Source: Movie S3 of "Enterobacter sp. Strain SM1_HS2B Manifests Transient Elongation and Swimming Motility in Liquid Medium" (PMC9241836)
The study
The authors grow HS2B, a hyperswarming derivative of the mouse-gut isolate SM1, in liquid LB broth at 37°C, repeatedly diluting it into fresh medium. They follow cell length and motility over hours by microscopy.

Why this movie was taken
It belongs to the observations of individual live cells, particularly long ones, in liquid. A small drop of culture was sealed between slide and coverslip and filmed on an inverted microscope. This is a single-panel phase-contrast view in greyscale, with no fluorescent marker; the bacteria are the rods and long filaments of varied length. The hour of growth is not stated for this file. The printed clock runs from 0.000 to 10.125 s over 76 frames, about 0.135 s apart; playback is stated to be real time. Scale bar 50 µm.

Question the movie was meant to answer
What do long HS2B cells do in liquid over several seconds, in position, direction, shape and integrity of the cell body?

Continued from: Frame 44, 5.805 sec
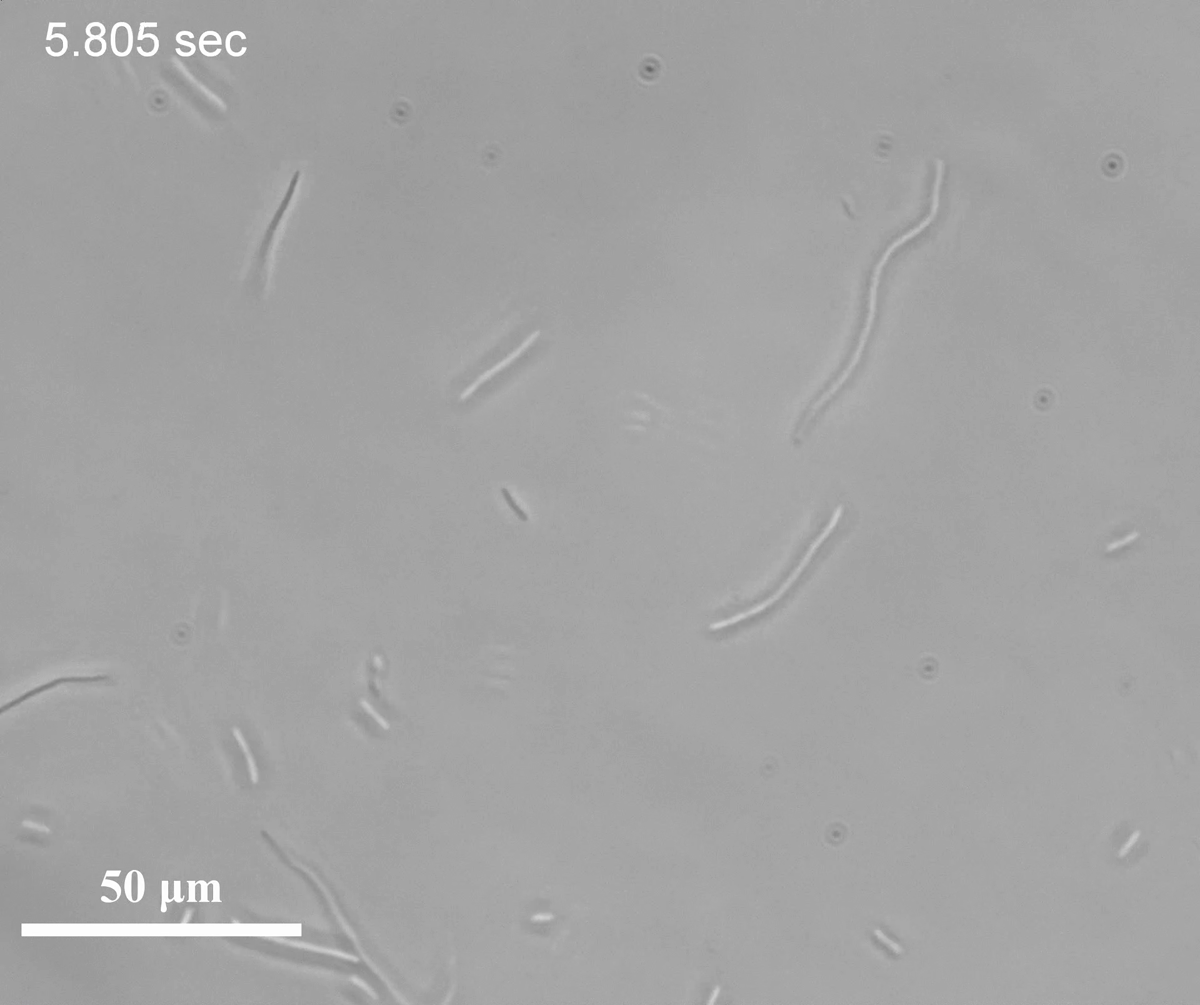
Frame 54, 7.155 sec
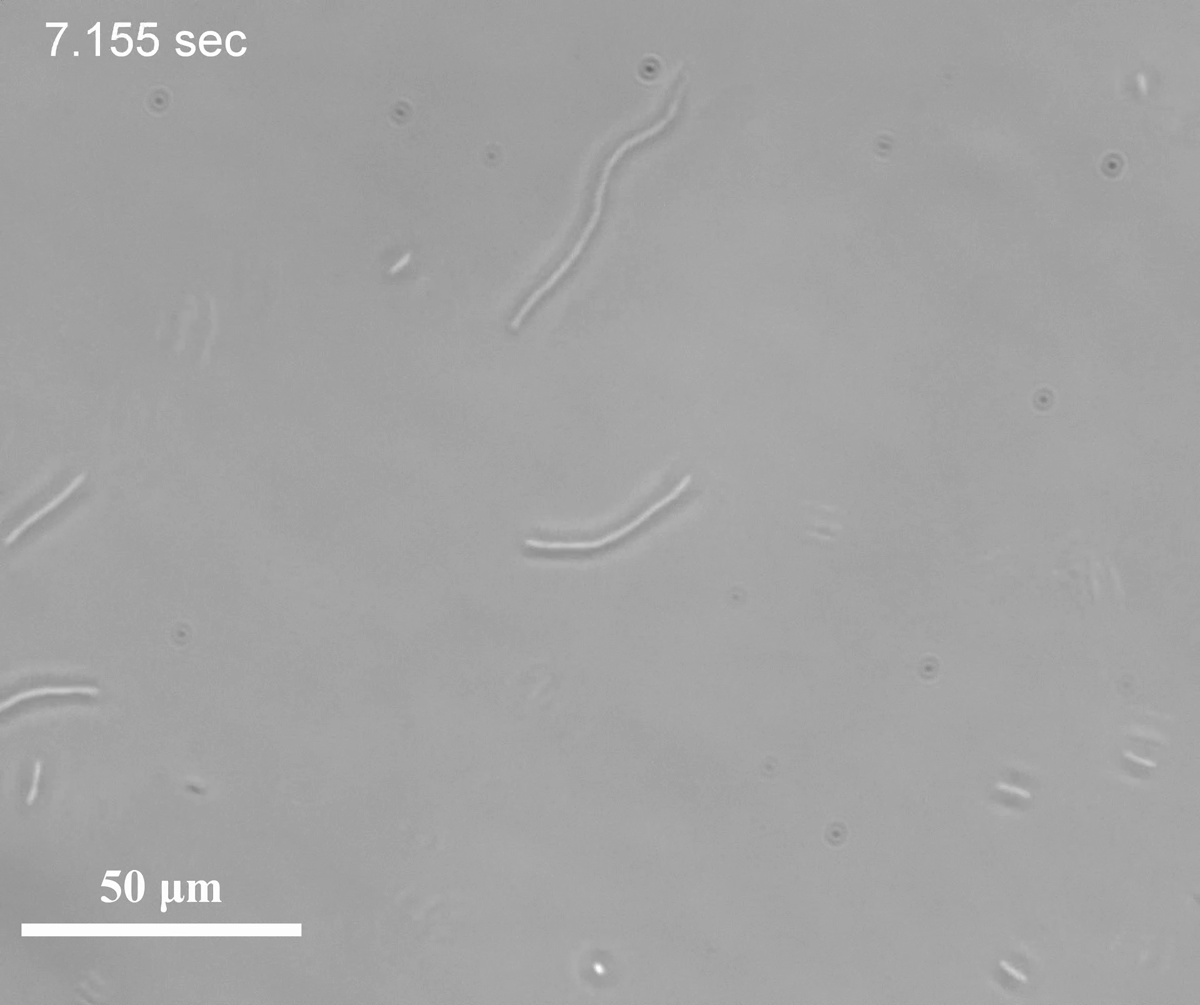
Both daughter cells keep swimming under flagellar power and now travel as separate individuals. Against passively drifting cells, the leader gains about 55 µm and the follower about 62 µm, or 40 and 46 µm/s, and neither fragments. Their nearest ends move from about 14 to 39 µm apart, because the follower has drawn out to one side.

The follower turns another 20° or so, unevenly, while the leader turns about 7° in the same sense. The follower's bow flips from one side to the other every frame or two as it rolls, so any steering by its curvature should largely cancel; this weakens body curvature as the cause of the turn. In other flagellated bacteria, counter-rotation of body and flagella beside a wall makes cells circle in one sense; that is a guess here, as depth is unknown.

A third filament, about 62 µm long, swims in at roughly 60–70 µm/s, its front bend changing direction. Great length therefore need not slow a cell, whereas the 17-µm rod nearby only drifts.

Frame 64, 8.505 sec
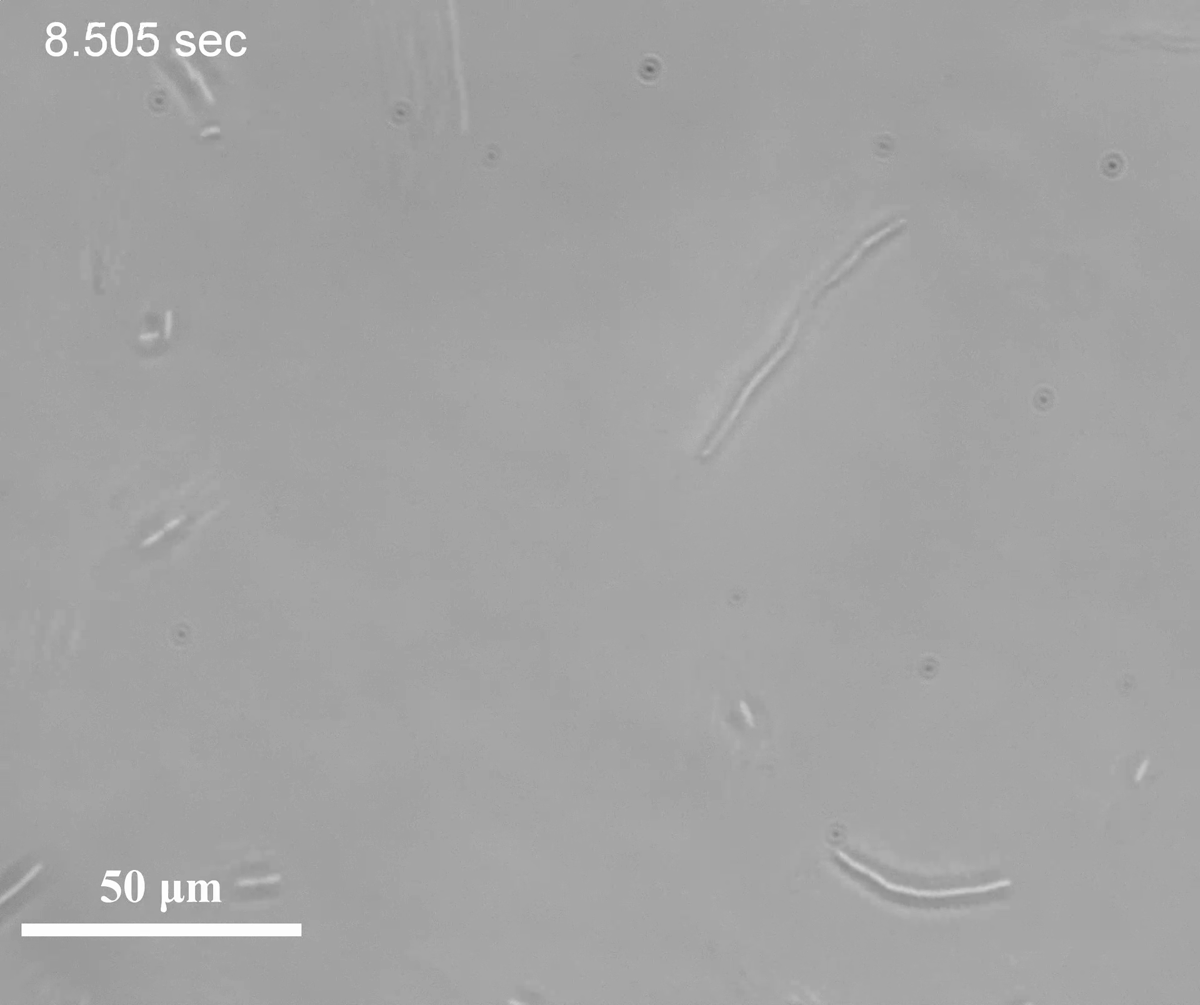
Both daughter cells keep swimming under flagellar power, and their paths diverge further. Once the drifters come to rest after about 7.8 s, the leader advances at about 45 µm/s and the follower at about 48 µm/s, while their nearest ends separate from about 40 to 74 µm.

The follower turns about 30° more in the same sense as before, the leader about 7°. The follower's bow alternates evenly between the two sides as the body rolls, so it shows no bias that would explain the turn. A persistent one-way turn better fits my guess of counter-rotation near a wall, though uneven thrust remains possible.

At 8.100 s a short piece seems to hang from the follower's rear, but it is a separate rod swimming past; the follower stays about 32 µm long. Another short rod passes the leader's rear at about 60 µm/s.

The leader's tip kinks sharply again, with a faint break at 7.830 s, and its bend still follows the roll of the whole body. The kink is therefore stiff; tilt through focus may deepen the notch, and an unfinished septum there is not excluded. Neither cell fragments.

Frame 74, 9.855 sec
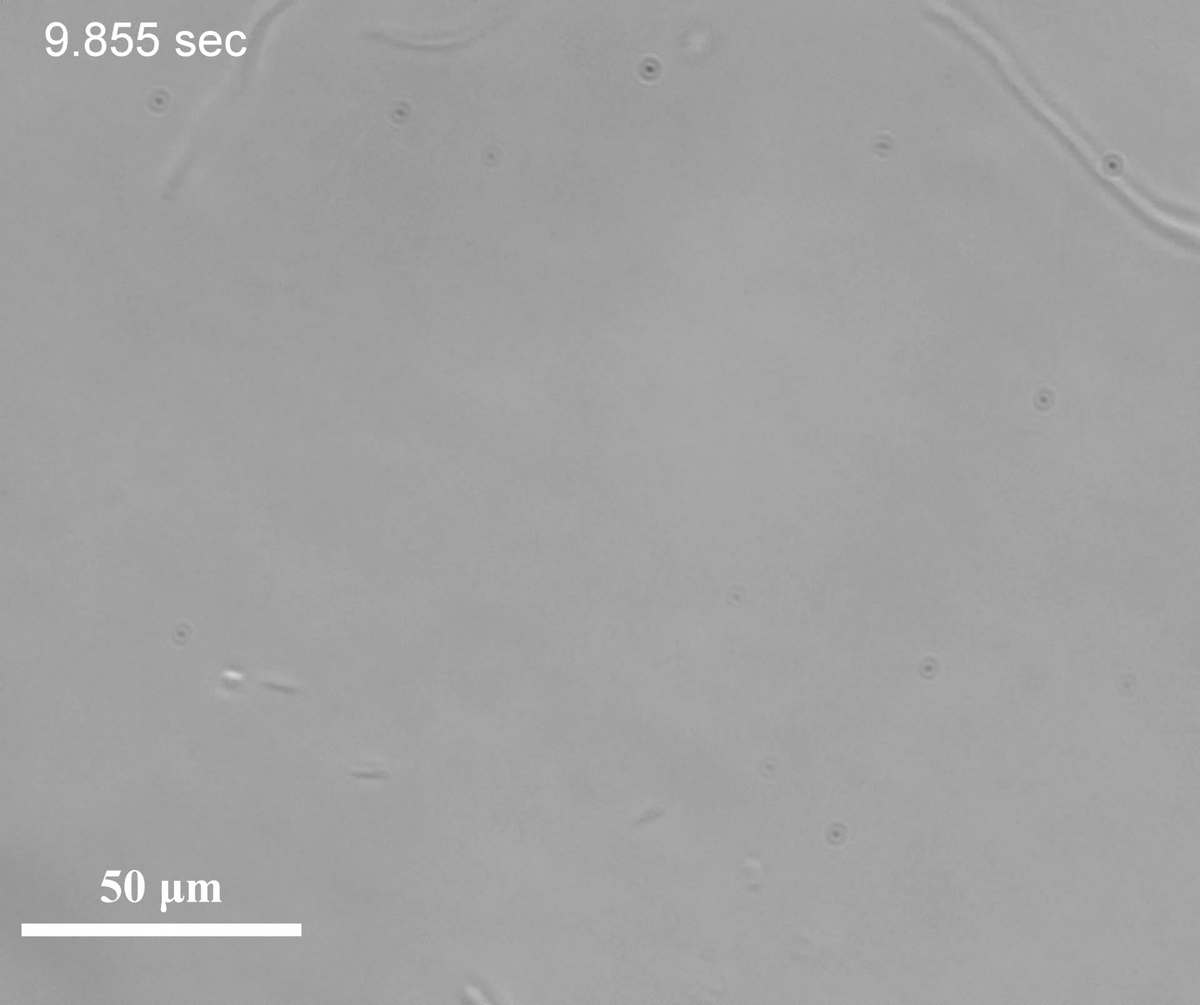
Both daughter cells keep swimming on their own flagella, now as widely separated individuals. A curved filament appears to drift passively, holding its shape; measured against it, the 58-µm leader gains about 60 µm, or 44 µm/s, kinked end first. The 32-µm follower travels at roughly 50–55 µm/s until it leaves the field after 9.585 s. Their nearest ends part from 74 to about 140 µm by then.

The follower turns only about 10° more, in the same sense, while its bow keeps flipping sides. A rolling curved body still fits; the slower turn makes steady wall circling less certain.

The leader's tip changes angle and contrast against its body, yet stays attached, so if a septum lies at its kink it has not come apart. Its rear finally blurs, probably as it tilts out of focus.

A defocused filament of about 60 µm swims along its own axis at roughly 75 µm/s, on a heading more than 90° away from the leader's, again showing that length need not limit speed. Another giant, at least 60 µm long, enters in the last two frames, too late to judge its motility.

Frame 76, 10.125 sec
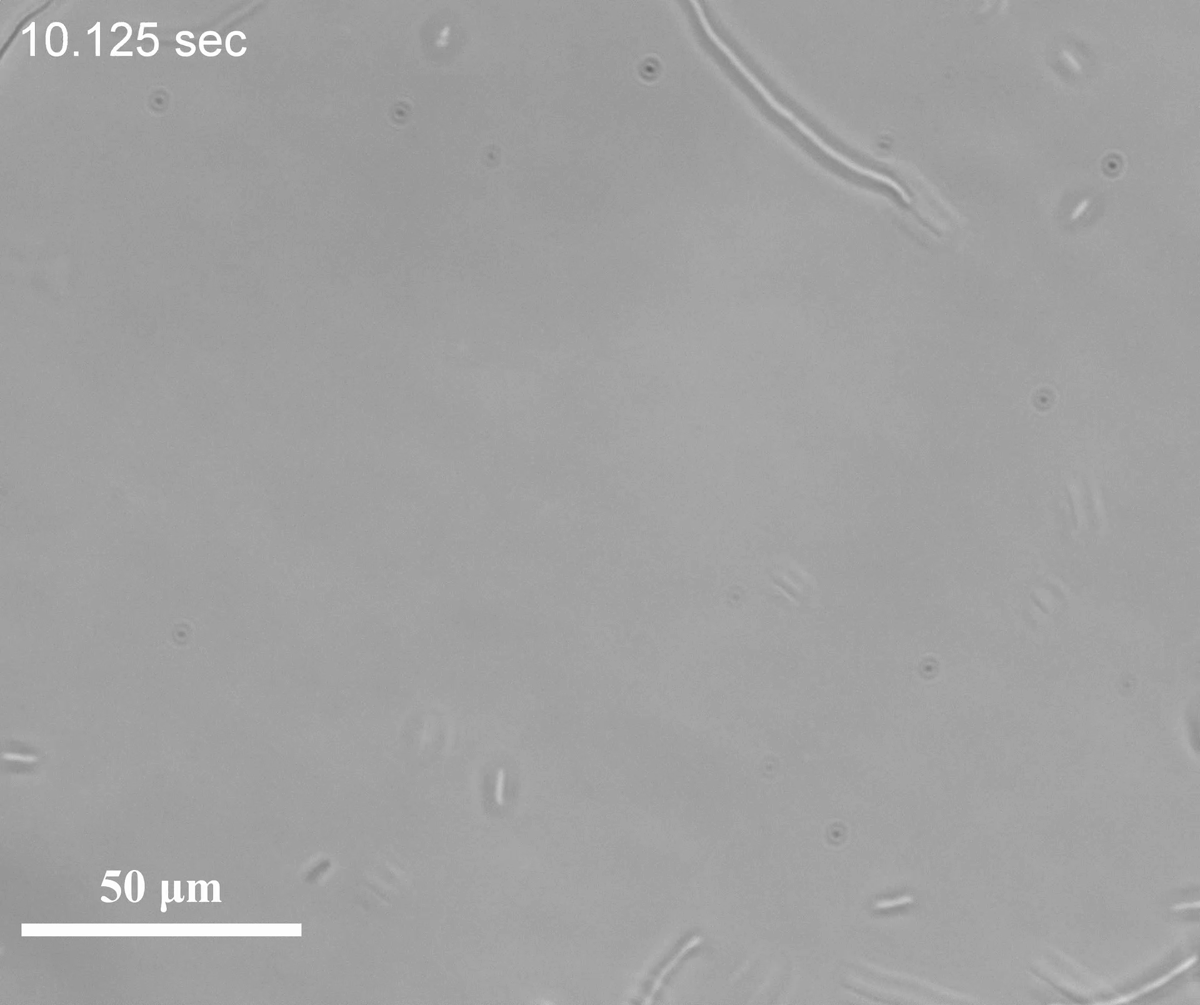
Several HS2B cells of very different lengths are swimming as the movie ends. In one step nearly everything shifts about 45 µm together, so most of that displacement is stage or fluid motion. Over the last 0.135 s that drift nearly stops: short rods still advance about 7–10 µm in different directions, while others barely move.

The newly arrived giant, at least 62 µm long, probably swims too. Its visible end retreats along the body's path by roughly 7 µm, near 50 µm/s, and the terminal bend reverses, as rolling or flexing would produce. A faint, defocused rod beyond that end was offset sideways one frame earlier, so it is more likely a neighbour than a fragment. Another filament enters tip first.

The leader is probably the sliver leaving at the opposite corner; its fate is unseen. No further cell visibly divides or lyses. Overall, great length did not prevent propulsion, and the one separation left two motile cells.

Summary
HS2B cells of very different lengths swim together in liquid. Rotating flagella, too thin to resolve here, presumably push each body forward while it counter-rotates. The central giant, about 90 µm long, swam kinked end first at 42–44 µm/s relative to drifting cells (0–2.7 s). Its front 58 µm rolled as one rigid bent body, about 2–3 turns per second if no faster rolling is hidden, while its rear 32 µm rolled out of step beyond a dim notch present from the first frame. A second giant folded into a broad curve, then straightened and swam out of view.

The giant then hinged at that notch by 2.970 s, a gap showed by 3.105 s, and two cells of about 58 and 32 µm parted after about 3.5 s. This was probably the end of a division whose septum formed earlier; the study's own description of Movie S3 is a swimming, elongated cell dividing into two swimming cells. Both kept swimming at roughly 40–50 µm/s without visible lysis. The follower turned about 85° in one sense between 4.455 and 9.585 s, while the leader turned much less, so their nearest ends lay about 140 µm apart when the follower left. Other filaments swam in different directions, but a hooked one only drifted.

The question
The movie answers most of it. Position and direction are clear once shared drift is subtracted: long cells advance along their axes, including the giant before separation (0–2.7 s) and both products afterward (4.050–9.585 s), with no obvious reversal in these tracked cells. The apparent shape changes of the two tracked bodies are explained almost entirely by rigid rolling: each outline moves between two fixed views at constant amplitude, and bends keep their place along the body. This agrees with the study's description of its Movie S4, rigid-body rotation rather than lateral undulation. The strongly folding second giant may still have flexed. Integrity is clear as an outcome: one filament became two motile cells (gap at 3.105 s, separate by 4.050 s). The two parts already rolled independently before the gap, which favours a finished septum with a last flexible link over breakage; previously joined sisters remain possible. The leader's fate is unseen.

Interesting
1. The filament split roughly 2:1 rather than at its middle, at a notch visible from the start. A second notch, at the leader's sharp kink 9–10 µm from its tip, never opened and that kink stayed stiff. Septum placement in filaments may favour off-centre sites, and swimming forces may help finish separation, with two bent bodies rolling out of step working the link. The split is certain; its mechanism is a guess. Membrane dye and labelled FtsZ, with and without motor inhibition, would test this.

2. Filaments of about 32, 58, 60 and 90 µm swam at comparable speeds, with two of about 60 µm among the fastest, whereas a hooked filament and a 17-µm rod drifted. Flagella added in proportion to length could balance the extra drag. Confidence is moderate, as few cells were tracked and defocus limits measurement. Flagellar staining with speed tracking across many lengths would test it.

3. The follower kept turning one way without an obvious tumble, although its bow alternated evenly between sides as it rolled. Wall-induced circling or uneven thrust could explain this, and long bodies may resist reorientation by motor reversal. Confidence is low. Three-dimensional tracking at known wall distances, with a non-tumbling *cheY* mutant, would distinguish these.

